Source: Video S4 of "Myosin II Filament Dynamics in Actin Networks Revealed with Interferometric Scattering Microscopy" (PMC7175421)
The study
The authors rebuild a minimal actin and myosin network from purified proteins on a supported lipid bilayer on glass and image it without labels by interferometric scattering (iSCAT) microscopy. There are no cells. Actin is from chicken breast muscle; it is tethered to the bilayer by HKE, a linker made of a histidine tag and the actin-binding domain of ezrin.

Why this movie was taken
It is part of the basic description of the membrane-bound actin network. The linker is too small to be seen directly, so individual actin filaments were followed instead. This example is a long filament, about 4 µm, inside the network. There is one panel, in grey scale with no fluorescent marker: actin filaments scatter light and give negative (dark) contrast. The time median of the sequence was subtracted, which removes signal from quasi-static parts of the network, so the surrounding network is largely hidden. The printed clock runs from 0 to 199 s over 200 frames, about 1 s apart. Scale bar 1 µm.

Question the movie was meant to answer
How does a long actin filament tethered to the bilayer behave over a few minutes within the actin network?

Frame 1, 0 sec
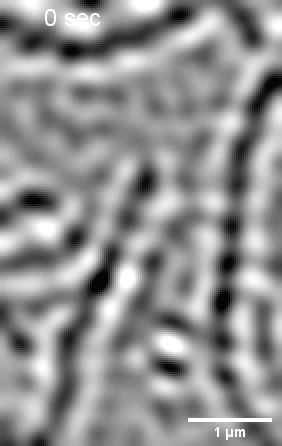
This is a minimal actin cortex built from purified proteins. Muscle actin filaments lie on a fluid lipid bilayer, held by HKE, whose histidine tag grips the membrane lipids while its ezrin domain binds actin. Each linker can probably diffuse with its lipids, so a tethered filament should be confined to the membrane plane yet still able to move within it. A long filament probably has many linkers, adding drag, and neighbouring filaments may block it sideways more than along its own axis. The experiment follows one such filament to see how freely it slides, bends or stays put, which reports indirectly on the unseen linker.

At the start, several filaments lie close to one another in the membrane plane. Two long ones run roughly side by side: one follows a smooth curve and leaves the field at both ends, while the slightly kinked one ends freely at the top and is probably the filament of interest. Their gentle bends over micrometres fit actin's known stiffness, with a persistence length of about 8 to 11 µm (PMC11786770). Darker beads along them may be crossings or uneven background, and cannot be read as linkers. A compact bright spot with a darker rim, probably a small particle or its subtraction ghost, lies between the two. Because the median was subtracted, these visible filaments probably lie away from their usual positions, while steadier network is hidden. One frame cannot yet show motion.

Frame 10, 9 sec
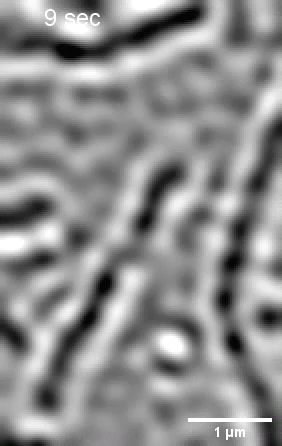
The filaments are jostling within the membrane plane, mostly bending and swinging rather than travelling, as thermal motion of a loosely tethered polymer would produce. In the kinked filament, the upper end tips toward and away from its long neighbour from second to second. Its lower end seems to draw back during the first two seconds, but another filament's end lies directly in line below it at 1 s, so separation of two overlapping filaments explains this at least as well as sliding. Its midsection shifts sideways by about 0.1 to 0.2 µm and returns. The faint gap there is probably not a break: it comes and goes, as expected when that stretch crosses its median position and is subtracted.

The curved filament pivots rather than translating: its upper part swings outward while its bend stays nearly fixed, suggesting a local constraint from linkers or a hidden crossing filament.

The kinked filament, a little over 3 µm long in view, shows both ends once its lower end is clear, so it is the better one to follow.

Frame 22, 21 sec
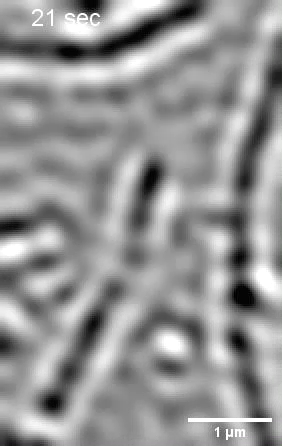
The tethered filaments keep undulating in the membrane plane, with no clear net travel, as expected if thermal kicks bend them while linker drag and neighbours restrain them. In the kinked filament, the upper end tips toward its long neighbour, stands upright at 11 s, tips back and briefly hooks over at 17 s, then is upright again by 21 s. Its lower end wanders by only about 0.1 to 0.2 µm, so the filament is flexing around a roughly held position. The midsection is faint throughout, probably because that stretch stays close to its median position.

The curved filament changes more. Its bend flattens between 9 and 15 s, the middle moving outward by about 0.2 to 0.3 µm, and by 21 s a gentler bend lies higher up. This weakens my earlier idea of a fixed local constraint: any tether there must be mobile or short-lived, which would suit linkers in fluid lipid, though a shifting hidden neighbour could also explain it.

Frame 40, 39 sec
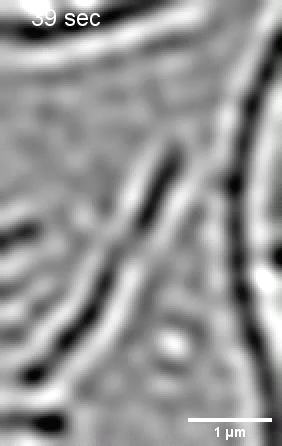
The kinked filament now seems to slide along its own length as well as bend. Its middle stays within about 0.1 µm, while the part above lengthens and the part below shortens by roughly 0.3 µm between 27 and 36 s, at a near-constant total length of just over 3 µm. This is the motion expected of a polymer hemmed in sideways, as in reptation. Mobile linkers would permit it, while a hidden crossing filament or a cluster of linkers may hold the middle.

The ends swing more freely. The lower half bows strongly at 27 s, straightens by 30 s, turns more upright by 36 s, then its end sweeps outward about 0.5 µm by 39 s. These reversals favour thermal agitation over directed pulling. The midsection is continuous at 36 s, supporting one unbroken filament.

The long curved neighbour kinks around 24 s, then relaxes into a smooth arc, so its bends are also transient.

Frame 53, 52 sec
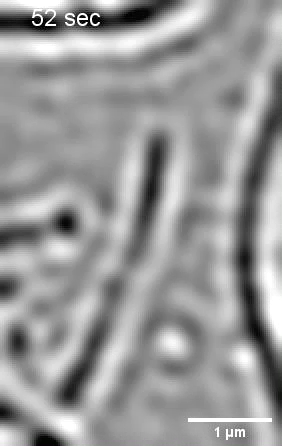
The kinked filament is rotating in the membrane plane about its middle, turning roughly 10 to 15 degrees more upright between 39 and 52 s. Its two halves do not turn together. The lower end draws in by about 0.3 µm between 39 and 41 s; the upper end leans toward the long neighbour until 43 s, then swings back about 0.3 µm, mostly between 46 and 48 s, and bends sharply at 50 s. Such uncoordinated, jerky motion fits thermal bending of a filament on mobile linkers. The middle itself shifts by roughly 0.2 µm, so any restraint there is loose, not a fixed pin.

Its visible length varies between about 2.8 and 3.3 µm, probably because ends fade or overlap neighbours, so the 0.3 µm sliding I reported at 39 s is less secure. Lengthwise sliding is better suggested by a shorter neighbour, whose tip advances about 0.4 µm toward this filament, with one brief retreat. The curved neighbour's upper part swings outward again.

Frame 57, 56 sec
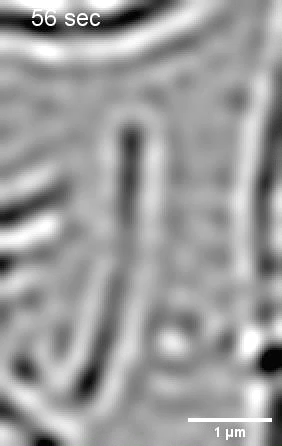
The kinked filament continues rotating more upright about its middle, by about another 10 degrees, and its two ends again move at different times. The lower end shifts about 0.15 µm toward the long neighbour in the first second; the upper end stays put until 54 s, then swings about 0.3 µm the other way within one second. Between these moves the middle carries an S-shaped bend, which relaxes into a gentle bow by 55 s. Length stays near 3.2 µm and the middle shifts only about 0.1 µm, so thermal bending about a loosely held midsection explains this better than sliding.

The curved neighbour loses its smooth arc by 53 s, where a compact strong scatterer appears along its lower part and persists. This may be a newly crossing filament, a sharp bend, or an arriving aggregate. Its middle then moves outward about 0.2 µm. The shorter neighbour tilts without further net advance, weakening sustained sliding there.

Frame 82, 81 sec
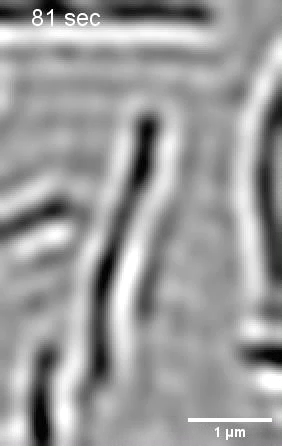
The kinked filament now leaves its usual path in jumps rather than a steady drift. Its midsection shifts about 0.2 µm away from the long neighbour between 66 and 67 s, wanders around this new position, and makes a further brief excursion to 77 s. That weakens my idea of a restraint at the middle; mobile linkers probably let the whole contour wander. At 77 and 81 s the stretch that was faint is continuous and strongly dark, with a bright ghost beside it where the median filament was subtracted, so the old gap was not a break.

The ends still move separately. The lower end swings in about 0.3 µm by 60 s, the upper end leans toward the long neighbour by 68 s, and the lower end lies outward from 72 s until it snaps back about 0.3 µm between 80 and 81 s. Both tips now sit roughly 0.4 µm further toward the upper end than in the first 20 s, with length unchanged at about 3.3 µm, which is better explained by slow sliding along the axis.

The long neighbour bows again. The compact scatterer beside it now looks elongated, favouring a filament end over an aggregate. A filament near the lower end swings from oblique to nearly upright, so the surrounding cage is mobile too. The bright spot between the filaments fades gradually and is almost gone, after small dark spots flickered around it.

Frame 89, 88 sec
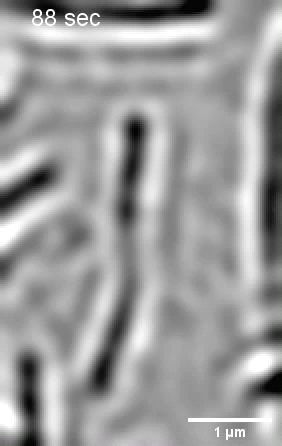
The filament's midsection has snapped back to its usual position, as expected of a polymer in a soft cage of mobile tethers and neighbours. After drifting over many seconds, the middle moves about 0.2 µm toward the long neighbour within one second, between 82 and 83 s. In the same second the lower end kicks outward by a similar distance, then recovers by 84 s, just as the upper end swings about 0.3 µm away from the long neighbour. Relaxing bends probably passed along the contour. The midsection fades again on returning, supporting median subtraction as the cause of the gap. The excursion's reversal revives a weak restraint at the middle, though not a fixed pin.

From 84 s the filament stays nearly upright at about 3.2 µm, with a varying bend below, so no net sliding is evident.

The shorter neighbour steepens and its tip recedes about 0.3 µm. A weak scatterer appears beside it, possibly another filament's end. Beside the long neighbour, the elongated scatterer pivots obliquely by 88 s, further favouring a filament end.

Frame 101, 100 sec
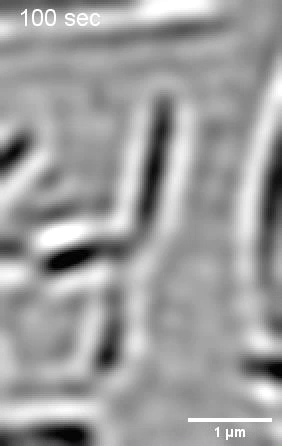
A strong scatterer, probably a bundle or overlapping filaments, appears beside the followed filament's midsection at 91 s and remains to 100 s, showing how abruptly the surrounding cage can change. The intense bright ghost alongside suggests that hidden network has shifted from its median position, though a newly arriving filament is possible. Its darkness reaches the filament at 91 s and in most frames from 94 to 97 s, but not clearly at 92 and 98 s, so they may be touching or merely crossing.

The filament keeps bending meanwhile: its lower end swings outward from 91 to 94 s, inward at 96 s, outward at 98 s and back by 100 s. Since 89 s both tips have moved about 0.2 µm toward the upper end at an unchanged length near 3.3 µm, so the filament is probably sliding slowly along its axis. The upper half leans toward the long neighbour with a sharp bend at the crossing, perhaps a new local obstacle.

Near its lower end, a neighbour apparently rotates from upright to almost horizontal within 10 s, so tethering still permits large rotations.

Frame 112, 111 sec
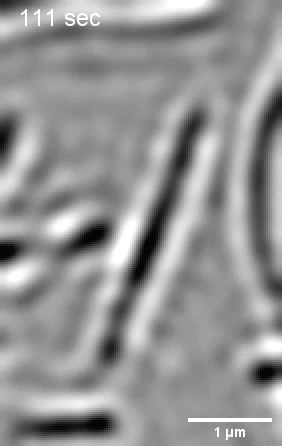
The filament makes a brief back-and-forth slide on top of a much slower one. Between 100 and 102 s both tips shift about 0.15 to 0.2 µm toward the lower end, and by 106 s both have returned. Over the whole movie so far, however, both tips have advanced about 0.6 to 0.7 µm toward the upper end, at an unchanged length near 3.3 µm. The filament has therefore slid along its own axis, the easy direction for a polymer hemmed in sideways, and mobile tethers would permit this. An S-shaped bend forms at 104 s and is gone by 106 s, as the upper end swings about 0.3 µm toward the long neighbour.

By 111 s the filament is nearly straight, with its middle displaced roughly 0.2 µm toward the long neighbour. That is opposite to its earlier excursion, favouring a soft cage that allows wandering both ways. The long neighbour bows inward after 107 s, narrowing the gap.

The strong scatterer beside the midsection did not last: it is replaced by a weaker filament-like end by 102 s, fades by 109 s and returns strongly at 111 s. The sharp bend there also disappeared, so any obstacle was brief, and hidden network shifting in and out of its median position probably explains the scatterer.

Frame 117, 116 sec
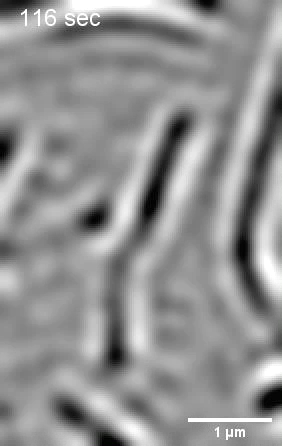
The filament bends and relaxes faster than the roughly one-second sampling can follow, as expected for a thermally agitated, semiflexible polymer on mobile tethers. It bows at 112 to 113 s as its lower half turns more upright, is almost straight at 114 s, bows again at 115 s and by 116 s is dog-legged, with an upright lower half below a tilted upper half. Contour length stays near 3.1 µm, so bending explains the tip movements without net sliding. In the last second the midsection returns about 0.2 µm away from the long neighbour and fades, as expected if it is back near its median path. The excursion seen at 111 s was thus brief too, supporting a soft, two-sided restraint.

The long neighbour reshapes independently: its inward bow flattens at 114 s, then a tighter bend appears about 1 µm lower. The nearly horizontal neighbour below rotates roughly 45 degrees by 114 s, confirming a mobile cage. The scatterer beside the midsection fades at 114 s, then returns as a compact filament-like end.

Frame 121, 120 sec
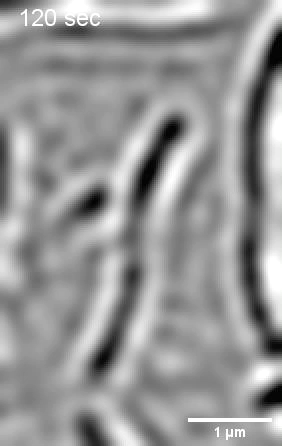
Thermal agitation briefly throws the filament into its strongest smooth bend of this stretch, and its stiffness unbends it within a second. The dog-leg opens by 117 s as the lower end moves outward about 0.2 µm. At 118 s the upper half leans toward the long neighbour, curving roughly 35 to 40 degrees over about 1 µm while the lower half stays steep. With a persistence length near 10 µm, such a bend costs only about 2 kT, so no motor or directed pull is needed. The upper tip swings back by 119 s, and by 120 s a shallow S-bend remains, its lower half bowed toward the long neighbour. Visible length stays near 3.1 µm, so there is no clear net sliding.

The long neighbour's tight bend flattens independently, and its upper part moves inward about 0.2 µm. The scatterer beside the midsection now appears as a short oblique rod, strengthening the filament-end reading. The filament below turns more upright, so the cage keeps rearranging.

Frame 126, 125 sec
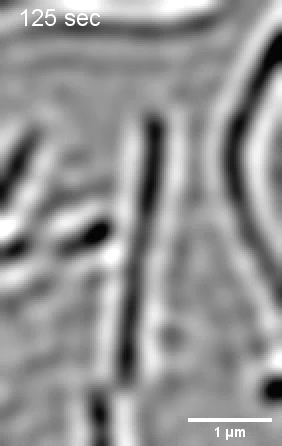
Thermal bending turns the filament more upright again, and its two ends again move separately. In the first second the lower end swings about 0.3 µm toward the long neighbour while the upper end barely moves. The upper third stays leaning, bowing the filament until 123 s, then swings back about 0.2 µm by 124 s, leaving it nearly straight. Visible length remains near 3.1 µm, with no clear sliding, so bends relaxing along a mobile, tethered polymer suffice.

The long neighbour bends strongly, turning roughly 50 degrees as its upper part moves inward and its lower part swings outward. The followed filament straightens meanwhile, so the two are not simply moving together.

The scatterer beside the midsection shuttles about 0.3 µm, fading from 122 to 124 s and returning as an oblique rod at 125 s. A dark patch roughly in line with it hints at one filament partly hidden by median subtraction. The filament below turns nearly upright in the last second, its end close to the followed filament's; contact cannot be judged.

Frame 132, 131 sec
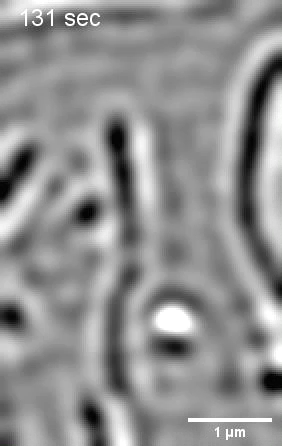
The filament swings through vertical and reverses its lean, as thermal rotation on mobile tethers allows. Its upper end drifts about 0.45 µm away from the long neighbour, mostly by 129 s, while its lower end wanders by only 0.1 to 0.2 µm. This swing is steadier than the earlier one-second jumps, perhaps because linker drag resists it, though random steps can look steady. By 131 s the middle lags behind both ends, leaving an obtuse bend toward the long neighbour and again suggesting a loose hold there. Both tips also slip about 0.1 µm toward the lower end, at a length near 3.3 µm, so the slow slide seen up to 111 s may have begun to reverse.

The long neighbour's bend moves about 0.4 µm upward along it at 127 s, returns by 130 s, then opens into a gentler arc, consistent with bending elasticity. The filament below flips between oblique and upright.

Between 130 and 131 s a strong pair, bright on one side and dark on the other, appears beside the lower half. It returns to the place where the bright spot faded about 50 s earlier, but not with the same pattern: the dark half now lies where the spot was bright, and the bright half about 0.3 µm away. Something at this site has moved or landed within a second. A scatterer shifting from its median position, a newly attached particle or a change in height could each do this, because height also changes iSCAT contrast.

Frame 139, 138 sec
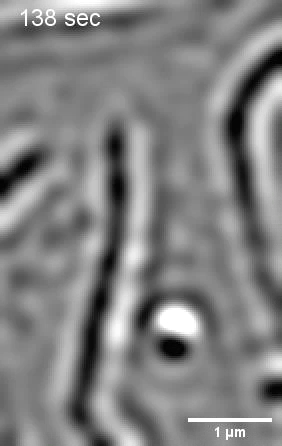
The filament rotates back through vertical and resumes its lean toward the long neighbour, so the reversal at 131 s was another thermal swing. It is nearly straight at 132 s. At 133 s its upper 0.5 µm hooks away from the long neighbour just above a short rod that reaches it, perhaps a brief obstacle. The hook relaxes by 134 s. Between 134 and 136 s the upper end swings about 0.25 µm toward the long neighbour and the lower end about 0.2 µm the other way; the lower end continues outward until 137 s, then slows. The middle follows by roughly 0.25 µm and darkens, so any hold there remains loose.

By 138 s the lower end merges with the filament below, probably an overlap, so the apparently longer contour does not show sliding. The upper tip nevertheless sits about 0.1 µm further back toward the lower end than at 131 s.

The long neighbour's bend migrates about 0.8 µm upward.

The bright-dark pair stays put throughout, so it is not a particle passing by. It is fixed to the surface or to steady network: either an object displaced beside its own subtracted ghost, or one newly attached at 131 s.

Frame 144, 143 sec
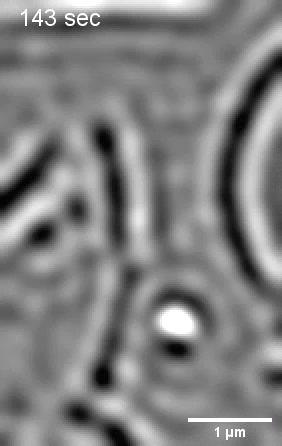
The filament stores thermal energy in a bend at its middle, releases it, then bends again within five seconds, as a semiflexible polymer on mobile tethers should. By 139 s its lower half has swung outward about 30 degrees while its upper half stays upright. At 140 s the upper end also leans away from the long neighbour, curving the filament roughly 45 degrees overall. With a persistence length near 10 µm, that costs only a few kT. It is nearly straight at 141 s, bowed again at 142 s, and by 143 s its lower end has moved inward about 0.25 µm.

The lower end now stands clear of the filament below, and contour length is again about 3.2 µm, confirming that the longer reading was overlap rather than sliding. The midsection fades whenever the bow returns it near its median path.

The long neighbour's bend moves about 0.8 µm back down and opens into a smooth arc, so its upward migration was not directed. Beside the midsection, two spots now lie in line, supporting one partly subtracted filament. The bright-dark scatterer stays fixed.

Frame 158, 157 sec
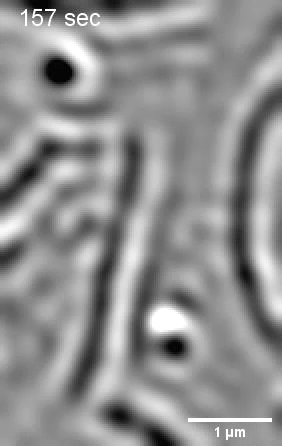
The filament bows repeatedly to one side and then crosses its usual path to the other, as thermal bending in a soft cage of mobile tethers allows. The bow of 142 s lasts to about 145 s, opens to a nearly straight shape at 148 s, and returns at 150 s; by 152 s the middle has swung toward the long neighbour, turning the contour roughly 50 degrees, still only a few kT. By 155 s the bow has mostly opened and the midsection fades on its median path; by 157 s the middle lies about 0.4 µm from its 152 s position and the lower end has swung outward about 0.3 µm. Length stays near 3.2 µm, and the L-shape with the filament below at 155 s separates by 157 s, so that was overlap.

A compact, strong scatterer enters at 146 s and wanders about 1.5 µm by 157 s, probably a diffusing aggregate or vesicle. The shorter neighbour then appears hooked toward the filament's upper end, though the particle's diffraction rings may contribute. The bright-dark scatterer remains fixed.

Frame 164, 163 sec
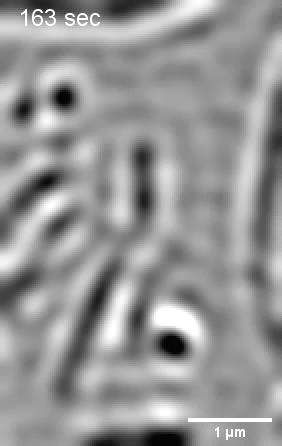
Thermal bending again swings the filament's two ends independently, as expected on mobile tethers. Its upper end leans about 0.2 µm away from the long neighbour by 160 s, forming an S-bend, then snaps about 0.4 µm back toward it within one second. It then stands upright by 163 s, above a lower half still angled outward. This dog-leg leaves the midsection near its median path, where subtraction probably hides it, so the gap is not evidence of severing. The end-to-end span stays near 3.1 µm, with no clear sliding.

The long neighbour's tight bow relaxes outward by about 0.3 µm, and the filament below turns nearly horizontal between 160 and 161 s, so the cage keeps changing.

The compact scatterer drifts to the shorter neighbour's tip by 161 s, joined to it by a dark spot, and is about 0.5 µm away one second later. Any contact was therefore brief. The tip's hook had already vanished by 158 s, so the particle's diffraction rings probably contributed to it.

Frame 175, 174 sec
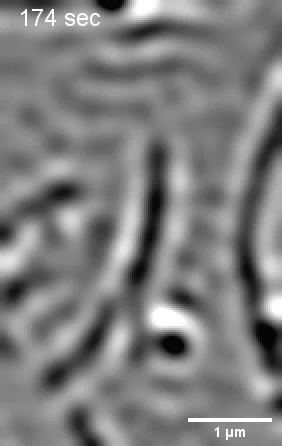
Thermal bending straightens the filament and then bows it tightly, and its stiffness partly undoes that bow within two seconds. The dog-leg opens by 165 s as the lower end swings in about 0.25 µm. From 168 to 170 s that end sweeps outward, and by 172 s the middle has moved toward the long neighbour, turning the lower third roughly 50 degrees. This bend probably costs about 5 kT, which is uncommon but needs no motor. By 173 to 174 s it has eased but not gone. The whole contour shows at 172 s, confirming the filament was not severed, and its length stays near 3.3 µm without clear sliding.

The filament below turns from horizontal to steep after 168 s, as the lower end sweeps out, so a collision may have contributed, though contact is not visible. The long neighbour bows inward about 0.2 µm.

The compact scatterer leaves the shorter neighbour, moving about 0.7 µm between 167 and 168 s, and passes out of view by about 171 s. If it is one particle throughout, its one-second steps suggest roughly 0.02 to 0.03 µm²/s, far too slow for a small free particle and more like a membrane-bound vesicle or aggregate.

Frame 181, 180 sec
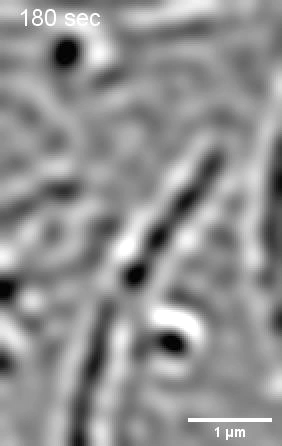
The filament keeps a bend in its lower third for several seconds, then swings over into the opposite bend. The relaxation I described at 174 s was partial and brief: by 175 s the lower arm is again swung out, turning the contour roughly 50 degrees, and the elbow stays about 1.0 to 1.2 µm from the lower end until 179 s. Counted from 171 s, the bend has lasted about eight seconds, whereas most earlier bends relaxed within a few, so something may be propping this one, perhaps a hidden crossing filament or the fixed bright-dark scatterer level with the elbow. A locally softer stretch of the filament or a slow thermal fluctuation is also possible, and the scatterer's diffraction ring may sharpen the elbow's appearance.

Meanwhile the upper end drifts about 0.7 µm toward the long neighbour, whose middle moves outward by about 0.4 µm, mostly after 178 s. In the last second the lower half swings steep, giving a dog-leg with an oblique upper half. The apparent longer span of nearly 4 µm probably includes overlap with the filament below, since length was near 3.3 µm until then, without clear net sliding. The gap lies near the median path, so severing is not implied. A compact scatterer like the earlier one comes back into view from 176 s.

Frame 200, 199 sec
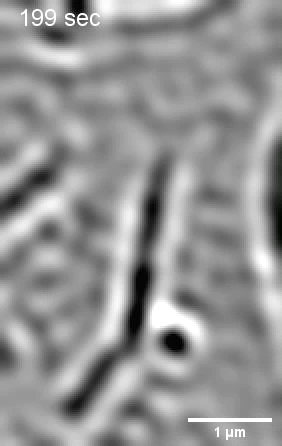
Thermal motion swings the filament upright, slides it back along its axis, and bends it again at about the same point of its length. Its upper end moves about 0.8 µm away from the long neighbour by 196 s. Between 183 and 193 s both tips shift about 0.3 to 0.5 µm toward the lower end at a length of 3.1 to 3.3 µm; the upper tip partly returns by 199 s. An elbow shows at 184 to 187 s, gives way to the opposite or S-shaped bend at 189 to 193 s, and returns from 194 s to the end. It lies about 1.1 µm from the lower end in the last six seconds, much as at 175 to 179 s, although it now sits about 0.2 µm further along, having moved with the filament. That fits a softer or damaged stretch of the polymer at least as well as a fixed obstacle; the bright-dark scatterer is still close, so a tether or obstacle there is not excluded.

The compact scatterer drifts out at about 187 s and appears again by 193 s.

At 199 s the filament is intact and both tips lie within about 0.2 µm of where they were in the first seconds. Its membrane tethering therefore permits bending, rotation and sliding, consistent with mobile HKE linkers, while the surrounding network probably confines larger movements. No directed, motor-like motion was seen.

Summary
HKE linkers hold actin filaments against a fluid lipid bilayer, so thermal energy can bend, rotate and slide them in the membrane plane while neighbours probably restrict larger movements. The followed filament kept a length of about 3.3 µm and flexed and rotated throughout. It stood nearly upright at 56 s, dog-legged at 116 s, bowed at 143 s, and angled near its lower end at 199 s. Its ends usually moved separately, mostly by 0.2 to 0.5 µm within seconds. Beneath this jostling it slid slowly along its own axis: both tips advanced together by about 0.6 to 0.7 µm toward the upper end up to about 110 s, then went back, so that at 199 s they lay within about 0.2 µm of their first positions. Its middle wandered both ways (77, 111, 157 s) and returned, which suggests a soft cage rather than a fixed pin. Most bends relaxed within a few seconds, but one about 1.1 µm from the lower end lasted from about 171 to 179 s and came back at about 184 to 187 and 194 to 199 s. Neighbouring filaments also bent, rotated and shifted. Gaps in the filament came and went, probably through median subtraction, not severing.

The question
The movie largely answers this for one filament. Over 199 s a long tethered filament keeps bending and rotating, slides by a fifth of its length and back, and ends near its starting place: the frames at 0, 56, 116, 143 and 199 s show changing shapes around much the same site. The equal shift of both tips at constant length makes sliding the best reading, although overlaps sometimes hide the lower end. This fits mobile tethers and network confinement, with no directed motion visible. In the companion movie of a short filament on such a membrane, the filament tumbles freely and wanders over more than 1 µm within 50 s, so the slower travel of the long one probably reflects its greater drag and more neighbours. What confines it is less certain, because median subtraction hides the steady network. The linkers are unseen, so their mobility is inferred. The filament measures somewhat less than the stated 4 µm, but it is the one long filament with both ends in view.

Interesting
First, the late bend recurs at nearly the same distance from the lower end, even after the filament slid by about 0.2 to 0.3 µm. It also lies near a fixed bright-dark scatterer. A weak point in the polymer and a local obstacle or tether are both possible; the bend's movement with the filament slightly favours the first. Confidence is low; bend-position maps from many filaments, with and without a nearby scatterer, would test it.

Second, that scatterer's site changed in three steps: a bright spot that faded by about 82 s, nothing visible until 130 s, then within one second a strong pair whose dark half lay where the spot had been bright. It is therefore not one unchanging object seen at varying strength. A displaced scatterer or newly attached particle could explain it; the raw movie before subtraction would decide.

Third, a compact scatterer wandered through at 146 to 171 s, briefly met a neighbour's tip, and it or a similar one returned from 176 to about 187 s and from 193 s. Steps giving roughly 0.02 to 0.03 µm²/s suggest a membrane-bound vesicle or aggregate. Confidence is moderate that it diffused, low about its identity; faster imaging with labelled lipid or actin would help.

